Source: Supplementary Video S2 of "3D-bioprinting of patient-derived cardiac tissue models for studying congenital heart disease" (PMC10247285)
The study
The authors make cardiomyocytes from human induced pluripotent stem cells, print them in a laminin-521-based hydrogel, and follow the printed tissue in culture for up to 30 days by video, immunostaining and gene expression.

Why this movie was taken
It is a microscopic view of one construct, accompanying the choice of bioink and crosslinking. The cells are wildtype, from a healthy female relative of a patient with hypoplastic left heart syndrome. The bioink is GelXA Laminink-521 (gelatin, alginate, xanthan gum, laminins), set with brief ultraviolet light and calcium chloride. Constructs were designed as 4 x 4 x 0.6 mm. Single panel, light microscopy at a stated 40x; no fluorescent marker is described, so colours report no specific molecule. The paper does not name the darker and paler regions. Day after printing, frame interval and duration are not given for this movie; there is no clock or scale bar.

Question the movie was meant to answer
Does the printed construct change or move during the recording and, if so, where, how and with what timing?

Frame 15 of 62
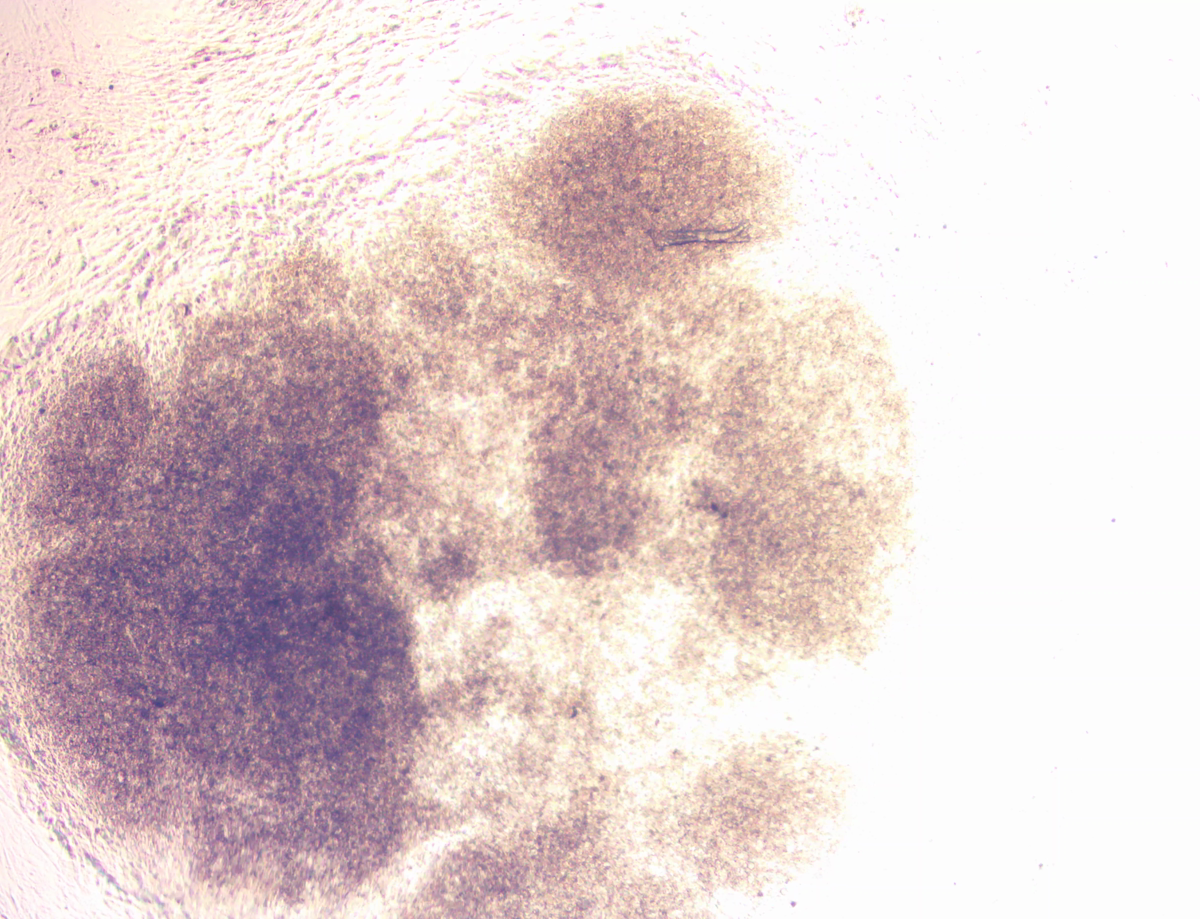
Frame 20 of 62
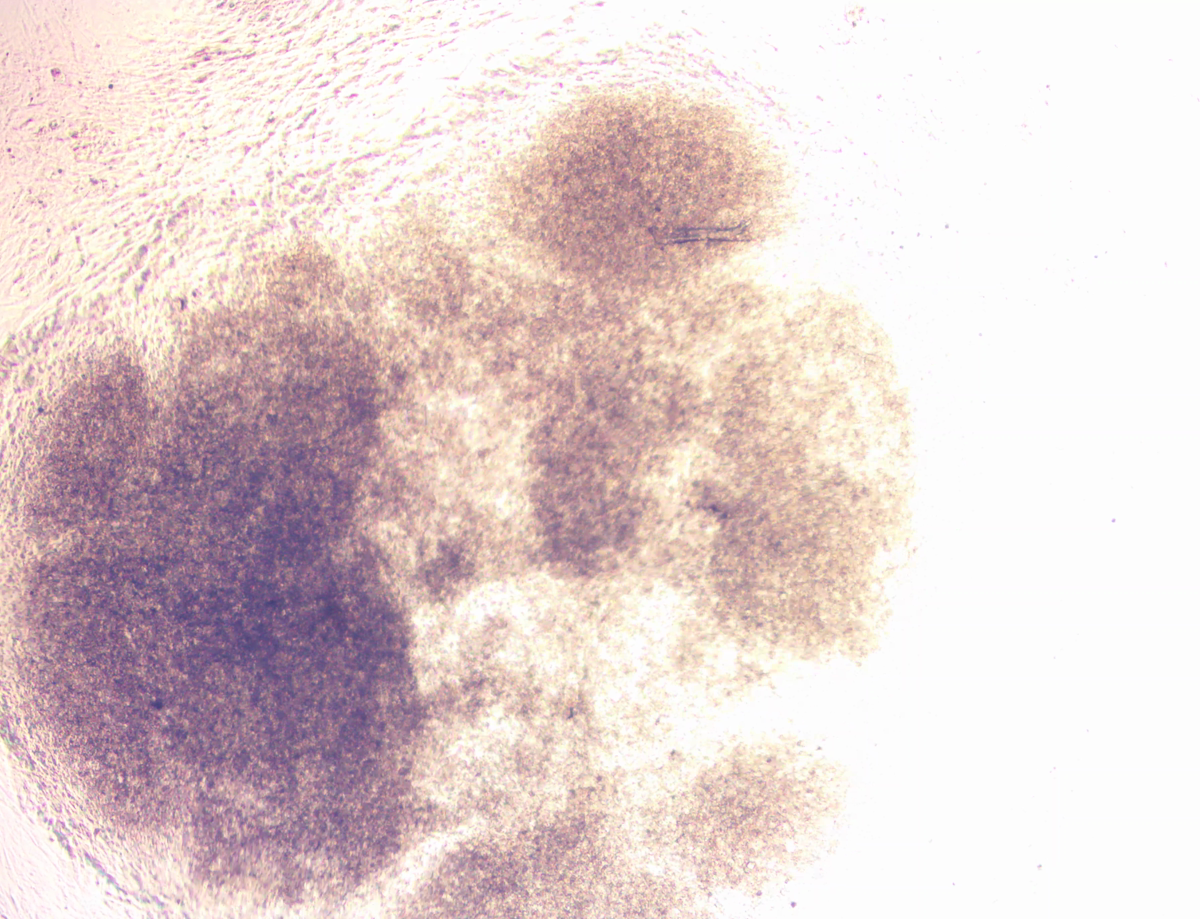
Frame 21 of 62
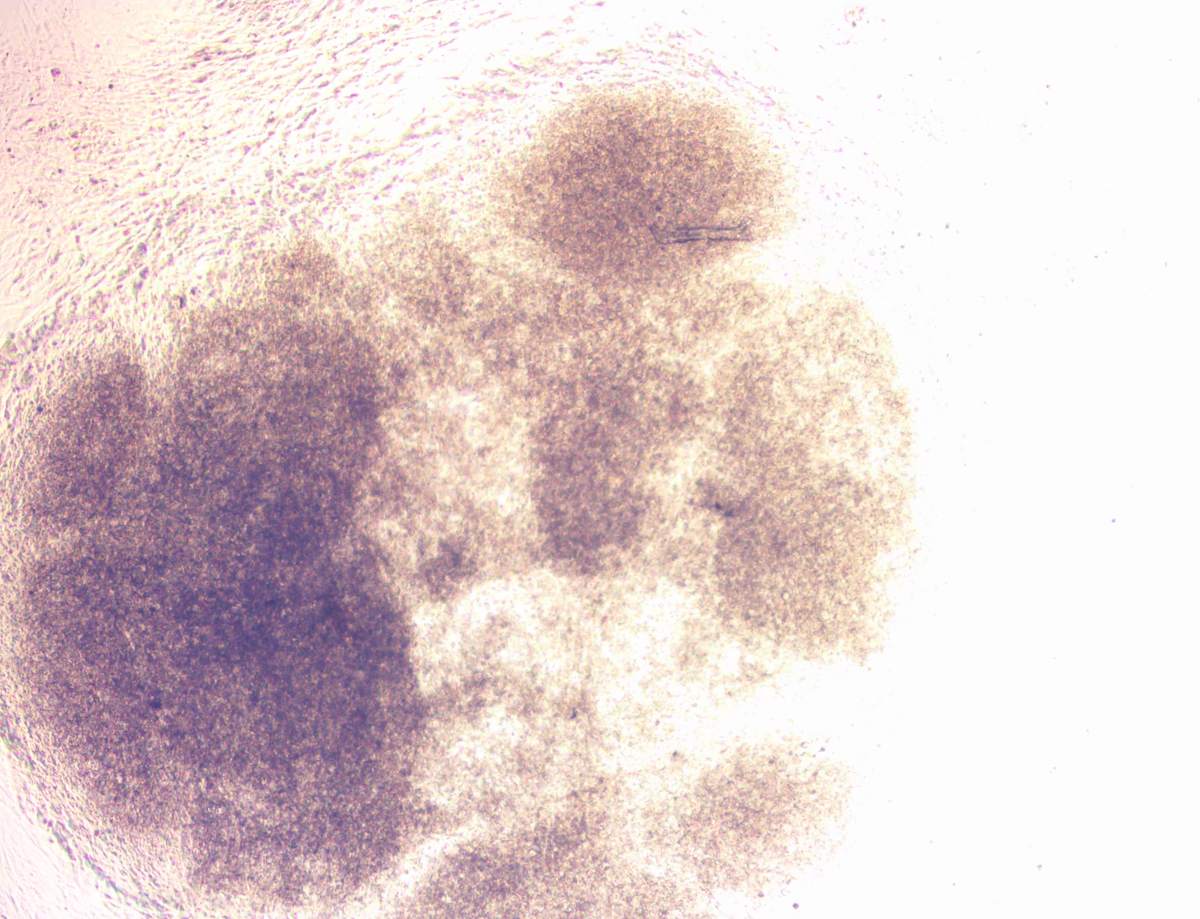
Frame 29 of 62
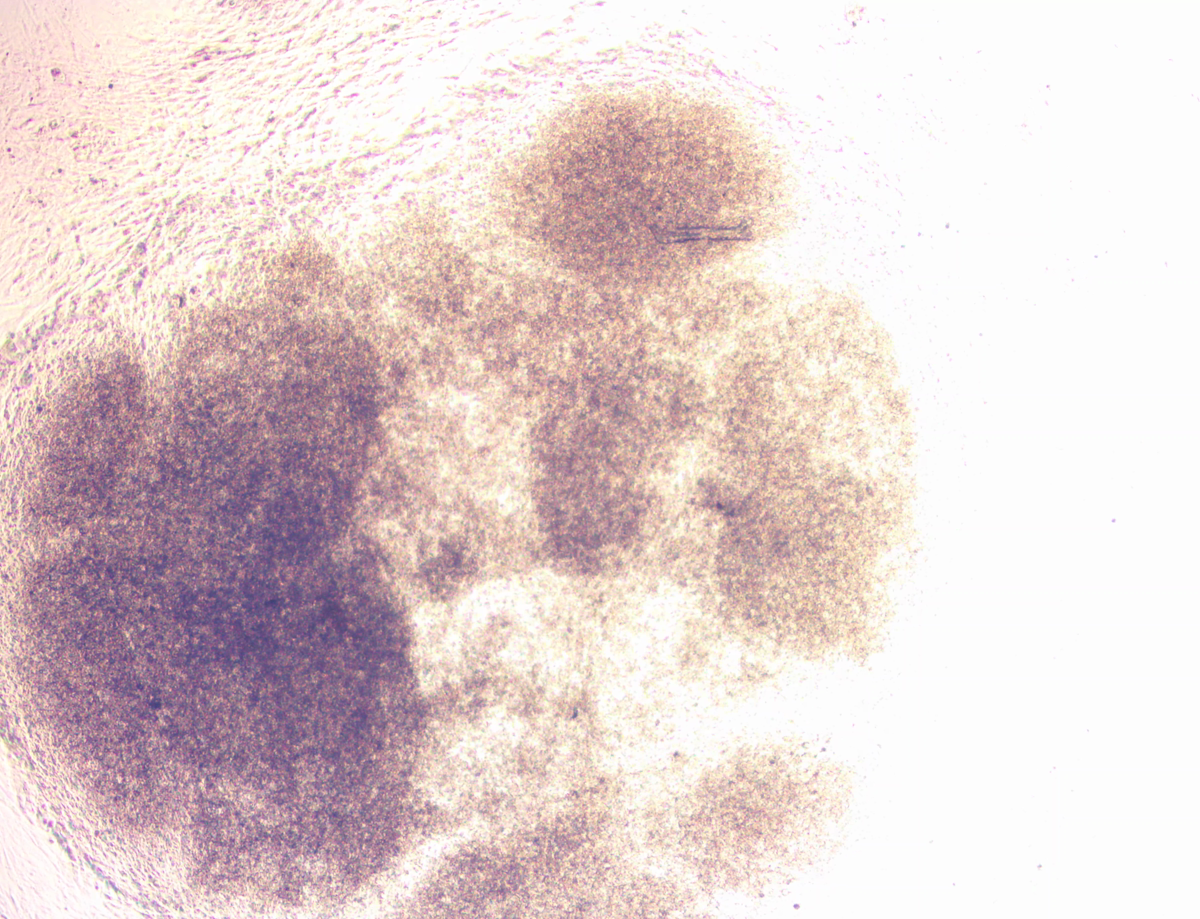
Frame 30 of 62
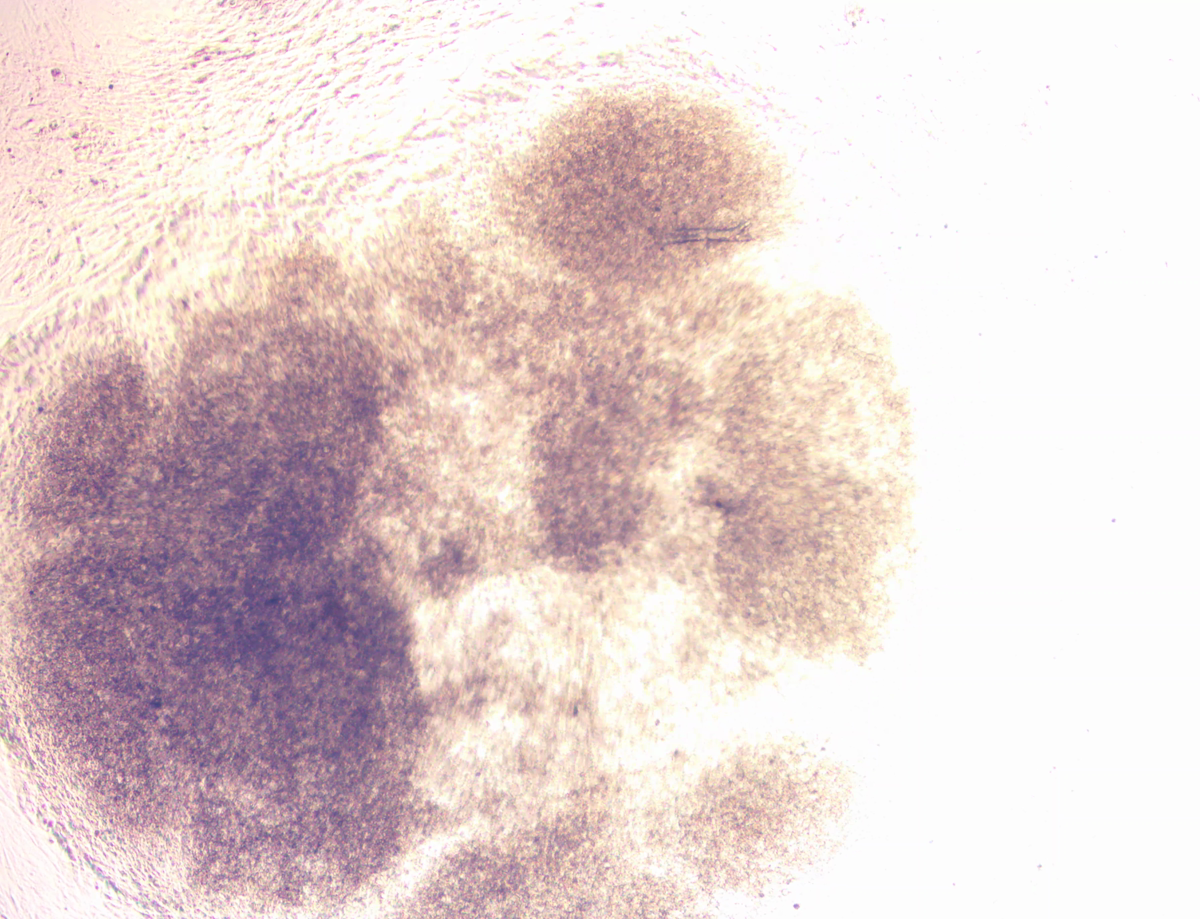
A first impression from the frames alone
The region that shortens last in the late beats is among the first to relax. Seen: the lower dense lobe lags at 14-15 and 46-47, yet by 20 and 51 it has returned as far as, or farther than, the early-starting flank. Its shortened phase is therefore shorter than its neighbours' in those beats. Established: in intact ventricle, late-activated regions often have shorter action potentials, partly through electrotonic coupling, which evens out the end of repolarization. Inference: a printed construct could show a similar inverse relation between activation time and duration, which would need good electrical coupling between the lobes. Rival explanation: the lobe is partly passive and simply recoils when the shoulder it is attached to lets go. Simple viscous delay fits poorly because it should slow both phases.

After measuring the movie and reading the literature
Late-moving lobe relaxes late, not early
In one beating printed heart tissue, the lower lobe moves last and drifts back early, but its own shortening both starts and ends later than that of the tissue above it, so early return of position does not mean early relaxation.

Electrical and drug tests cannot be run on this file, the left flank's strain is too small to time, and there is one construct with three complete beats. The cause is therefore untested.

A beating sheet of muscle is mechanically joined, so where a patch sits depends on its own contraction and on its neighbours. The first reader saw the lower dense lobe reach its contracted position last and leave it early, and suggested that late-activated tissue contracts more briefly.

The movement is real. With three repeated frames removed, the bottom of the lobe was at -1% and 2% of its excursion at frames 14 and 46, when the shoulder was at 18% and 52%. At frames 20 and 51 it kept 35% and 29%, against 47% and 43%. By position, it is displaced for less time than shoulder and left flank in 3 of 3 beats. Equally late bottom-right tissue returns among the last, so this was never a general rule.

Local shortening tells a different story. Area strain in the low bottom region falls later than in the shoulder in 4 of 4 relaxations (85/59/42/51% left against 38/20/14/15%). By vertical length, the lower lobe relaxes later than the upper lobe in 24 of 24 column-beats and starts later in 23 of 23 measurable ones; columns overlap, so these are not independent. Pooled durations are alike: 4.24±0.10 frames for the whole lower lobe and 4.29±0.08 for the upper. Synthetic frames were read correctly. Early return of position arises partly because the lobe's upper end shifts and carries it back.

Some measurements lean the other way. Column durations are 0.20 and 0.15 frame shorter in beats 2 and 3, though not in beat 4 (+0.02); a middle strip has brief vertical shortening; low-bottom duration is below the shoulder's in beat 3. Simulated timing error is 0.07-0.11 frame. A weak partial effect is thus possible, but not the half-frame seen in position.

Best explanation: the lobe contracts late and relaxes late, carried in part by its neighbours (inference). A wholly passive lobe fits poorly, since it stays shortened after the shoulder has mostly let go; slight stretch at frame 30 shows some pulling.

The paper reports only averaged displacement, and none of its seven figures shows regional timing. Uneven local strain timing is known in cardiac microbundles (PMC10965069). Movie S1 cannot test this lobe.

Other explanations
1. Electrotonic inverse activation-duration relation: predicts offset nearly synchronous and duration falling with onset. Against: offset later in 24 of 24 column-beats; over 336 overlapping strain sites onset-offset rho 0.78 and onset-duration rho +0.27. For: offset lag is a little smaller than onset lag in beats 2 and 3 (0.34/0.37 against 0.49/0.52), equal in beat 4 (0.30/0.31). A weak partial effect is not excluded, nor is any voltage gradient. About 8%.

2. Lobe wholly passive, recoiling when the shoulder lets go: against, low bottom still holds 42-85% of its shortening when shoulder is at 14-38% in 4 of 4 beats. For some passive pulling: slight lower-lobe stretch at frame 30 (area -0.15). As sole cause about 5%.

3. Brief contraction confined to the middle strip of the lower lobe: vertical strain is brief (3.87 frames; 0.25/0.12 left at frames 20/51). Against: its area duration is 4.13±0.28 and it keeps horizontal shortening (1.28/1.16 of a small peak); stretch by still-shortened neighbours explains it. About 6%.

4. Repeated frames, drift, blur: repeats removed, rest baseline within about 0.02 before each beat, blurred synthetic case recovered. About 1%.

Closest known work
Nearest: PMC10965069 (opened, passages), MicroBundleCompute. Same: local strain in beating cardiac tissue, with subdomains that peak at different frames and some that stretch. Differs: microbundles, and no late-on/early-off lobe discussed in the passages read.

PMC6895104 (opened, passages), AR-DIC, the source paper's own method: displacement, strain, synchrony and propagation in cardiomyocyte tissue. Differs in sample.

PMC3792354 (opened, passages): inverse activation-time to action-potential-duration relation, slope -1.03 in rat and -0.26 in pig. Differs: voltage in native ventricle; our mechanics show no clear relation.

PMC2785780 (abstract in search only): velocity, displacement and strain as separate measures.

Left as new: only the description of this lobe in this one movie.

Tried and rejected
Displacement durations as evidence of contraction duration (misleading). Single-frame rank correlations of displacement fractions: negative (-0.45 to -0.72), meaning early sites relax early, not an inverse duration rule. Left flank-layer strain: unusable. Beats 3 and 5 starting from below: not supported, lower strain is near zero or stretched at frames 30 and 61 while the shoulder shortens. S1 as a replicate: no comparable lobe; its two sides make about 5 and 7 movements in the same clip, a separate matter. Exact equality of durations: narrowed after column medians of -0.20/-0.15/+0.02 frame; two edge columns (x 128, 352) go the other way, with longer lower-lobe duration.

